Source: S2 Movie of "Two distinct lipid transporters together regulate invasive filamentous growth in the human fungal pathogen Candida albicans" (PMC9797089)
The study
The authors delete genes for lipid transporters in the fungal pathogen Candida albicans, including the flippase Drs2, which moves phospholipids across membranes. They test how this affects serum-induced filamentous growth and the distribution of lipids and polarity proteins.

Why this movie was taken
It follows two reporters together in the same living cells lacking both copies of DRS2 (drs2/drs2), incubated with serum; S1 Movie is the wild-type counterpart. CRIB-GFP reports active Cdc42, a polarity GTPase. Mlc1-mScarlet is a myosin light chain used as a marker for the Spitzenkörper, a cluster of vesicles at the hyphal apex. Left panel: CRIB-GFP, inverted grey (dark = signal). Middle: Mlc1-mScarlet, inverted grey. Right: merge, with CRIB-GFP in green and Mlc1 apparently in magenta (overlap whitish). Frames are maximum projections of 21 z-sections. The printed clock runs from 00:00 to 01:20, apparently hours:minutes; 17 frames would then be 5 min apart, although the caption says 10 min. No scale bar is visible.

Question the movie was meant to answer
Where are active Cdc42 and Mlc1 over time in drs2/drs2 cells in serum, and how do the two distributions compare?

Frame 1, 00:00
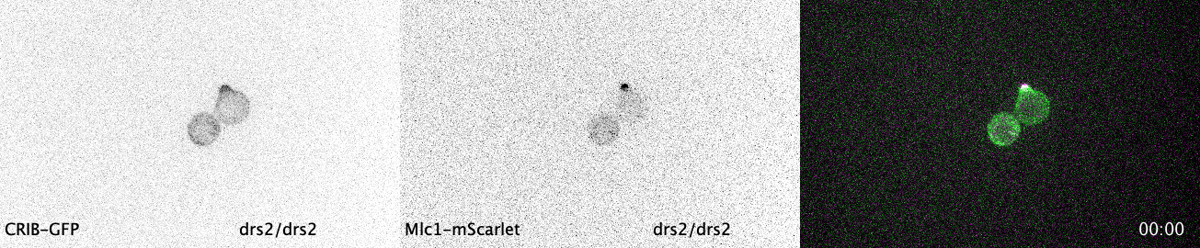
These are two touching, roundish *Candida albicans* cells, probably a mother and daughter, that lack the flippase Drs2 and have been placed in serum. Serum normally drives a yeast cell to push out a germ tube that elongates into a hypha. Growth is confined to one membrane site, where active, GTP-bound Cdc42 organises actin cables. Secretory vesicles travel along these cables and gather behind the apex as the Spitzenkörper, supplying new membrane and wall enzymes. In yeasts, Drs2 moves phosphatidylserine, and to some extent phosphatidylethanolamine, to the cytosolic leaflet, mainly at the late Golgi. The resulting negative charge is thought to help hold Cdc42 at the membrane. The movie therefore asks whether active Cdc42 and the vesicle cluster can stay together at one tip without this flippase.

At the start, one mutant cell has already polarised. It carries a short, tapering protrusion, with CRIB-GFP concentrated in a cap at its end and Mlc1 in a more compact spot overlapping that cap. So losing Drs2 has not prevented this cell from choosing a site or gathering both markers there. Its neighbour has no bud, germ tube or Mlc1 focus, and its CRIB signal is spread over the cell with a modestly stronger rim, so it shows no clear polarity site yet.

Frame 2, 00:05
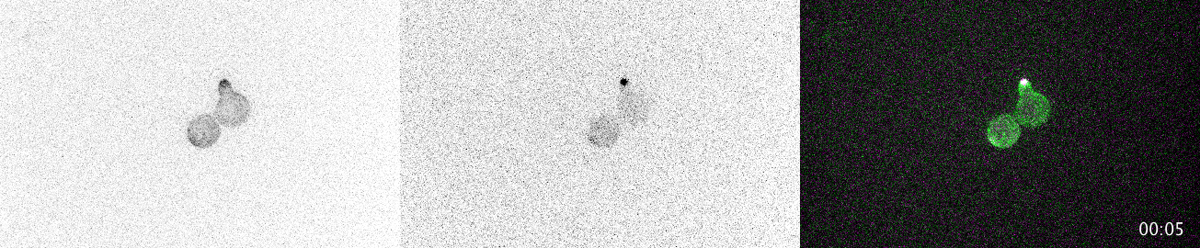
The polarised mutant cell is now extending a germ tube: its tapering bump has become a short, narrow peg, and both markers have moved outward with its tip. This suggests that secretory vesicles are being delivered and fused at the apex, so the polarity site seen at the start is already driving growth without Drs2.

Mlc1 remains a single compact, round spot at the very end, as expected for a Spitzenkörper-like vesicle cluster. CRIB-GFP is also strongest at the tip, but extends farther back along the peg. Active Cdc42 therefore covers a broader zone than the Mlc1 cluster, probably because it marks the membrane dome while Mlc1 marks the vesicles gathered beneath it. At this early stage the two remain together.

The neighbouring cell still has no outgrowth or Mlc1 focus, and its CRIB signal remains spread over the cell, so it has not visibly polarised.

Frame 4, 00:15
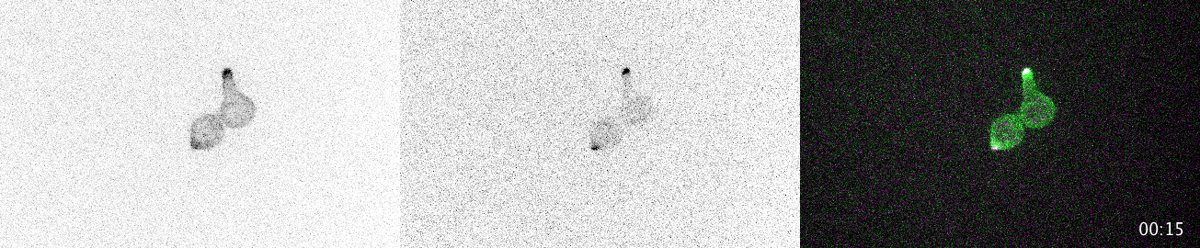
The second mutant cell has now broken symmetry as well, choosing a growth site at the pole facing away from its neighbour. Active Cdc42 first gathered there as a broad crescent on a still-round cell, with a weak Mlc1 focus. Within about five more minutes, that cortex had become a pointed bump with Mlc1 concentrated at its tip. This order fits Cdc42's self-reinforcing activation, which probably recruits actin cables and vesicles before enough membrane and wall are added to bend the surface. Both cells can therefore establish polarity without Drs2, though not at the same time.

The first cell's germ tube lengthened steadily by roughly a third of the mother cell's diameter, staying narrow. Its CRIB-GFP cap is more intense at the apex, with weaker signal continuing down the sides, while Mlc1 remains a compact apical spot. Active Cdc42 and the presumed vesicle cluster are still coupled at both tips, so any later requirement for Drs2 has yet to show.

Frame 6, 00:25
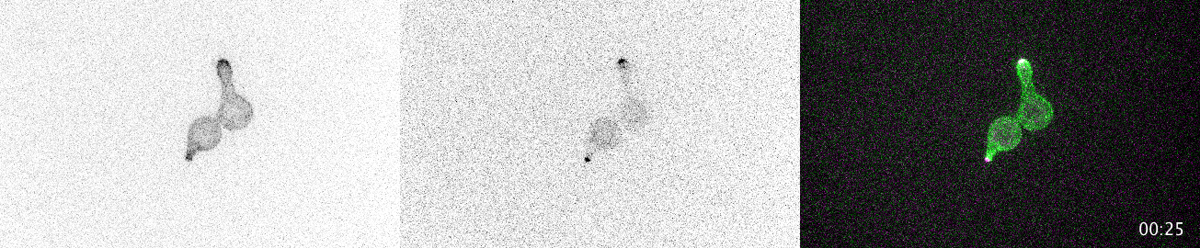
The older germ tube is losing its tight apical focus: it is still lengthening, but its end is widening into a rounded club, broader than the neck behind it. Active Cdc42 has spread with this shape. At 00:15 CRIB-GFP formed an intense cap; by 00:20 that cap had weakened and signal extended around the enlarged end, and by 00:25 it was strongest at the apex again, but over a wider dome. Mlc1 shifted toward one side of the tip at 00:20, then became a broader apical patch with faint signal behind it. Vesicles are probably now fusing over a larger area, so new wall goes into width as well as length. In the wild-type counterpart movie both tubes keep an intense CRIB-GFP cap over this period, although the narrower one also looks slightly wider at its end. The faltering cap, more than the modest widening, therefore points to missing Drs2, though each movie shows only two cells.

The younger cell has turned its bump into a narrow, tapering germ tube. Its Mlc1 remains a compact terminal spot, while CRIB-GFP is weaker there and reaches back along the tube, so the two markers still share the tip but differ in extent.

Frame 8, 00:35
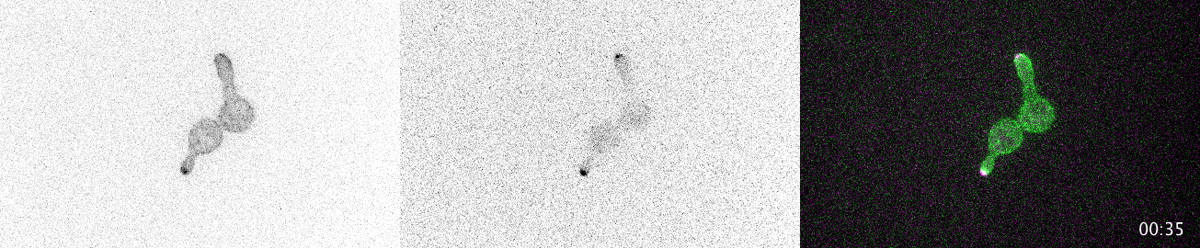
The two germ tubes are diverging: the older is slowing and losing apical active Cdc42, while the younger keeps a strong polarity site. The older tube gains roughly half as much length as the younger and remains a blunt club. Its CRIB-GFP cap fades toward the level along the tube sides. Bleaching alone is unlikely to explain this, because the younger tip stays intense in the same frames.

Mlc1 in the older tip became a compact spot again at 00:30, so its earlier broadening was not a one-way loss of focus. By 00:35 it is weaker and sits off-centre, on the side of the dome facing the neighbouring cell. Some vesicle clustering therefore probably persists as the Cdc42 cap weakens, but its position is unstable.

The younger tube retains an intense terminal Mlc1 spot inside a strengthened CRIB-GFP cap, although its end has become slightly wider than its neck. Whether it will follow the older tube is still open.

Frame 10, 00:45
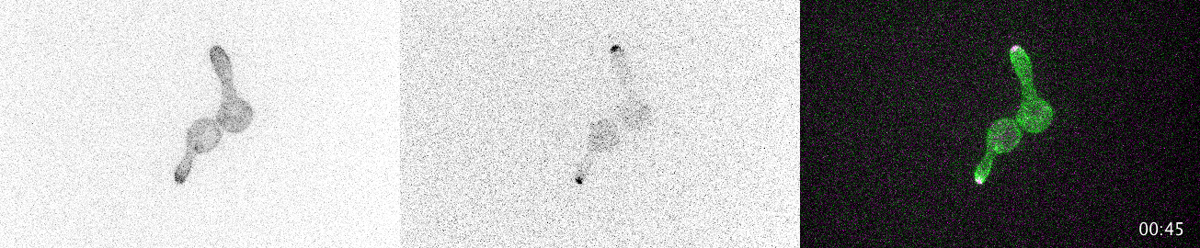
Active Cdc42 is now loosening at the younger tip too, while Mlc1 stays apical in both germ tubes, so the two markers are beginning to part. In the younger tube, the intense CRIB-GFP cap weakened by 00:40 and spread over a widening dome, repeating what the older tip did earlier. Its Mlc1 dimmed and broadened at 00:40 but was a compact terminal spot again by 00:45.

In the older tube, CRIB-GFP at the tip is barely above the level along the sides, yet Mlc1 strengthened after 00:35 and moved from one flank back toward the apex. Vesicle clustering there probably needs only a little active Cdc42, below what CRIB resolves, or is sustained by actin cables already in place.

The older tube lengthened by about a quarter of a mother-cell diameter and the younger by slightly more, so the older one's slowing was not lasting: losing a strong Cdc42 cap has not yet stopped extension.

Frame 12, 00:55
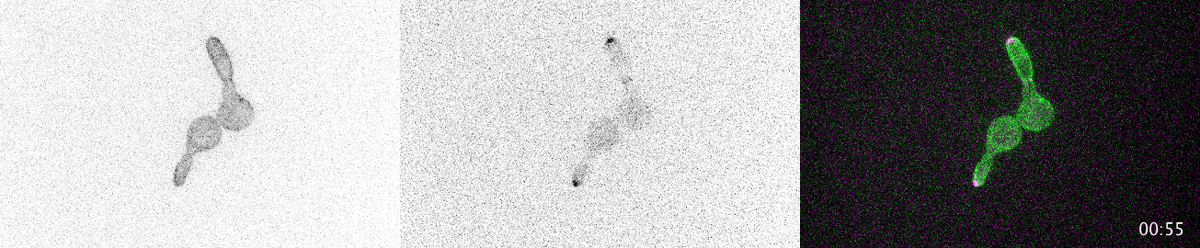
Active Cdc42 has now lost its strong apical cap in both mutant germ tubes, while Mlc1 still gathers at each end. In the younger tube, the intense CRIB-GFP at the tip fades by 00:50 and by 00:55 is close to the level along the sides, so its polarity site has followed the older tube's course. Mlc1 there loosened briefly, then became compact again. In the older tube, Mlc1 slid to one shoulder of the dome.

The older tube gains about a quarter of a mother-cell diameter and the younger only about half as much, so the younger slows as its cap disappears. The older tube's extension argues against any simple link between a resolved cap and growth.

The older tube stays pinched near its base, where a faint Mlc1 spot appears at 00:55. Mlc1 also joins the cytokinetic ring in yeasts, so this may be an early ring, but one dim frame cannot establish that.

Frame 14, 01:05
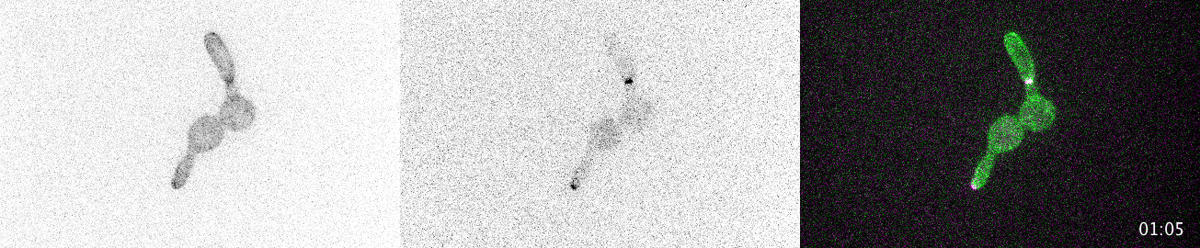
The older germ tube has switched from tip growth towards dividing. By 01:00 most of its Mlc1 has left the apex, and the dim signal at the pinched neck has become two spots on opposite sides, as an actomyosin ring seen edge-on would appear. By 01:05 these have merged into one narrower, brighter spot and the tip is nearly empty. This strongly supports the early ring suspected at 00:55 and suggests it is now constricting. CRIB-GFP also rises there by 01:05, perhaps reporting active Cdc42 at the septum, although membrane folded together could contribute.

This tube gains only about a tenth of a mother-cell diameter, as expected if secretion is redirected to the division site. In the wild-type counterpart movie, both filaments form an Mlc1 ring while the apical Mlc1 spot and CRIB-GFP cap persist, the tip keeps extending, and no CRIB-GFP rise is resolved at the ring. The mutant tube instead empties its tip while dividing at a pinched neck; constricted division sites are typical of pseudohyphae, whereas true hyphae lack them (PMC6463138).

The younger tube keeps apical Mlc1, barely lengthens and shows no ring yet, but CRIB-GFP begins to strengthen at its tip by 01:05.

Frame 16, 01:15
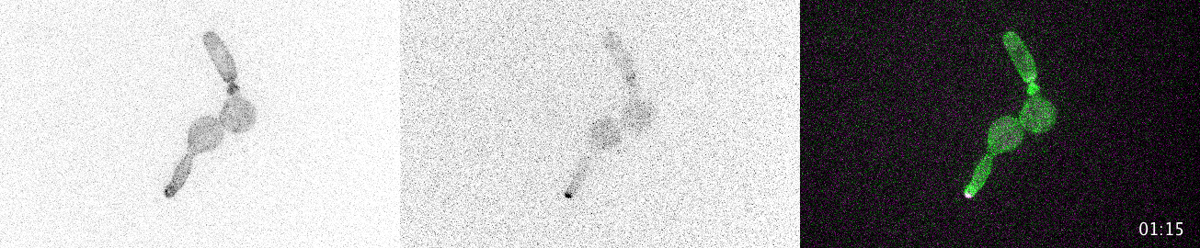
The older germ tube appears to be finishing cytokinesis. The Mlc1 spot at its neck fades through 01:10 and is only faint by 01:15, as expected if the actomyosin ring has closed and is disassembling. CRIB-GFP does the opposite at first: by 01:10 it has strengthened there and resolved into two patches across the neck, brighter on the mother side. By 01:15 the waist is narrower and both patches, though still clear, are dimmer. Active Cdc42 probably lies on both new membranes, perhaps guiding septum secretion, though crowded membrane may add signal. CRIB-GFP peaking as Mlc1 falls, then outlasting it, places active Cdc42 mostly after ring closure. The wild-type filament whose ring comes and goes shows no such CRIB-GFP accumulation, so this may be a feature of the mutant. Cell separation is not shown. The tip stays without a focus of either marker, and extension has essentially stopped.

The younger tube has repolarised: a clear CRIB-GFP cap surrounds its compact, bright Mlc1 spot, and it gains about a quarter of a mother-cell diameter. Its loss of the cap at 00:55 was therefore temporary, not a repeat of the older tube's course. Without Drs2 this tip can still rebuild a Cdc42 cap, perhaps because its persistent Mlc1 cluster kept delivery aimed there.

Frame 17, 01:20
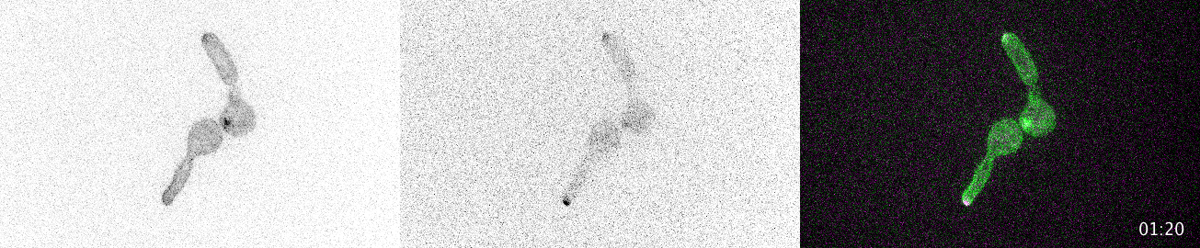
Both compartments of the older cell show a polarity site again after the apparent cytokinesis, while active Cdc42 has left the neck. The two CRIB-GFP patches there are gone by 01:20. A bright patch has appeared on the mother cell's side facing the neighbour, with a weak Mlc1 spot at the same place and no bulge. The intense CRIB-GFP with little Mlc1 suggests active Cdc42 has gathered before much vesicle traffic arrives. A CRIB-GFP cap and a similarly weak Mlc1 spot have also returned at the old tube tip, so its arrest was probably a pause for division. Two simultaneous sites fit separated compartments that polarise independently, but they appear in only one frame and no new outgrowth is shown. A mother cell in the wild-type movie also gains a late CRIB-GFP crescent on its rim, so a mother-cell site need not result from losing Drs2.

The younger tube gains about a sixth of a mother-cell diameter with Mlc1 compact at its apex, while its CRIB-GFP cap dims again. Without Drs2, then, active Cdc42 can repeatedly form sites, but its apical cap fluctuates and only partly tracks Mlc1. Both wild-type filaments keep a clear cap around the Mlc1 spot, so the fluctuation sets these mutant tips apart.

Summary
A *Candida* hypha grows when active Cdc42 marks one membrane site and directs vesicles there. These two *drs2/drs2* cells could establish such sites in serum but did not hold them steadily. One cell was already polarised at 00:00, with a CRIB-GFP cap overlapping a compact Mlc1 spot. The other polarised by 00:15, both markers gathering before its surface bulged. Both germ tubes then widened beyond a narrower neck and lost their strong Cdc42 caps, the older by about 00:35 and the younger by 00:55, while Mlc1 mostly stayed apical and extension continued, sometimes slowly. From 01:00 the older tube moved Mlc1 from its tip to its pinched neck, where a ring appeared to form and constrict. CRIB-GFP rose there, peaking at 01:10 as Mlc1 faded, consistent with cytokinesis. By 01:20 active Cdc42 had left the neck for the old tip and the mother cell's flank. The younger tube rebuilt its cap between 01:05 and 01:15; at 01:20 it was still elongating, but the cap had dimmed.

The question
In these *drs2/drs2* cells, active Cdc42 and Mlc1 first share the growing tip, CRIB-GFP as the broader cap and Mlc1 as the compact spot (00:00–00:15). They then diverge: active Cdc42 spreads along the tube while Mlc1 usually stays focused at or near the apex (00:45–00:55). They coincide again at the neck (01:05), with CRIB-GFP outlasting Mlc1, and strong CRIB-GFP appears with only a weak Mlc1 spot on the mother's flank (01:20). The wild-type counterpart movie differs: both filaments keep a tight CRIB-GFP cap around apical Mlc1 throughout, even while an Mlc1 ring forms. From 00:20 to 01:00 they also extend roughly two and a half times faster, if the magnification is the same. So a steady cap, rather than the ability to polarise, is what these mutant tips lack. With two touching cells per movie, how typical this is remains unknown.

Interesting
1. The older tube's tip lost Mlc1 during apparent cytokinesis and stopped extending, whereas both wild-type filaments kept apical Mlc1 and kept growing while a ring was present. It may have reverted towards pseudohyphal growth. I am confident of the Mlc1 shift, less of the identity change. Imaging a hypha-specific reporter and a septin in many mutant and wild-type cells would test this.

2. Extension continued after the resolved Cdc42 cap faded, and the younger cap returned around a persistent Mlc1 spot. Vesicle delivery may sustain growth and help rebuild the cap; a weak cap below detection is equally possible. Confidence is moderate to low. Brief actin disruption or optogenetic Cdc42 recruitment, with an exocyst marker, could distinguish these.

3. After apparent septation, active Cdc42 appeared on the mother's flank while the tube tip repolarised. The compartments may polarise independently, the flank site preparing a branch or bud. The patch is clear in the last frame, its fate unknown, and a wild-type mother cell also shows a weaker late crescent. Longer imaging with a membrane marker, and photobleaching across the neck, would test this.

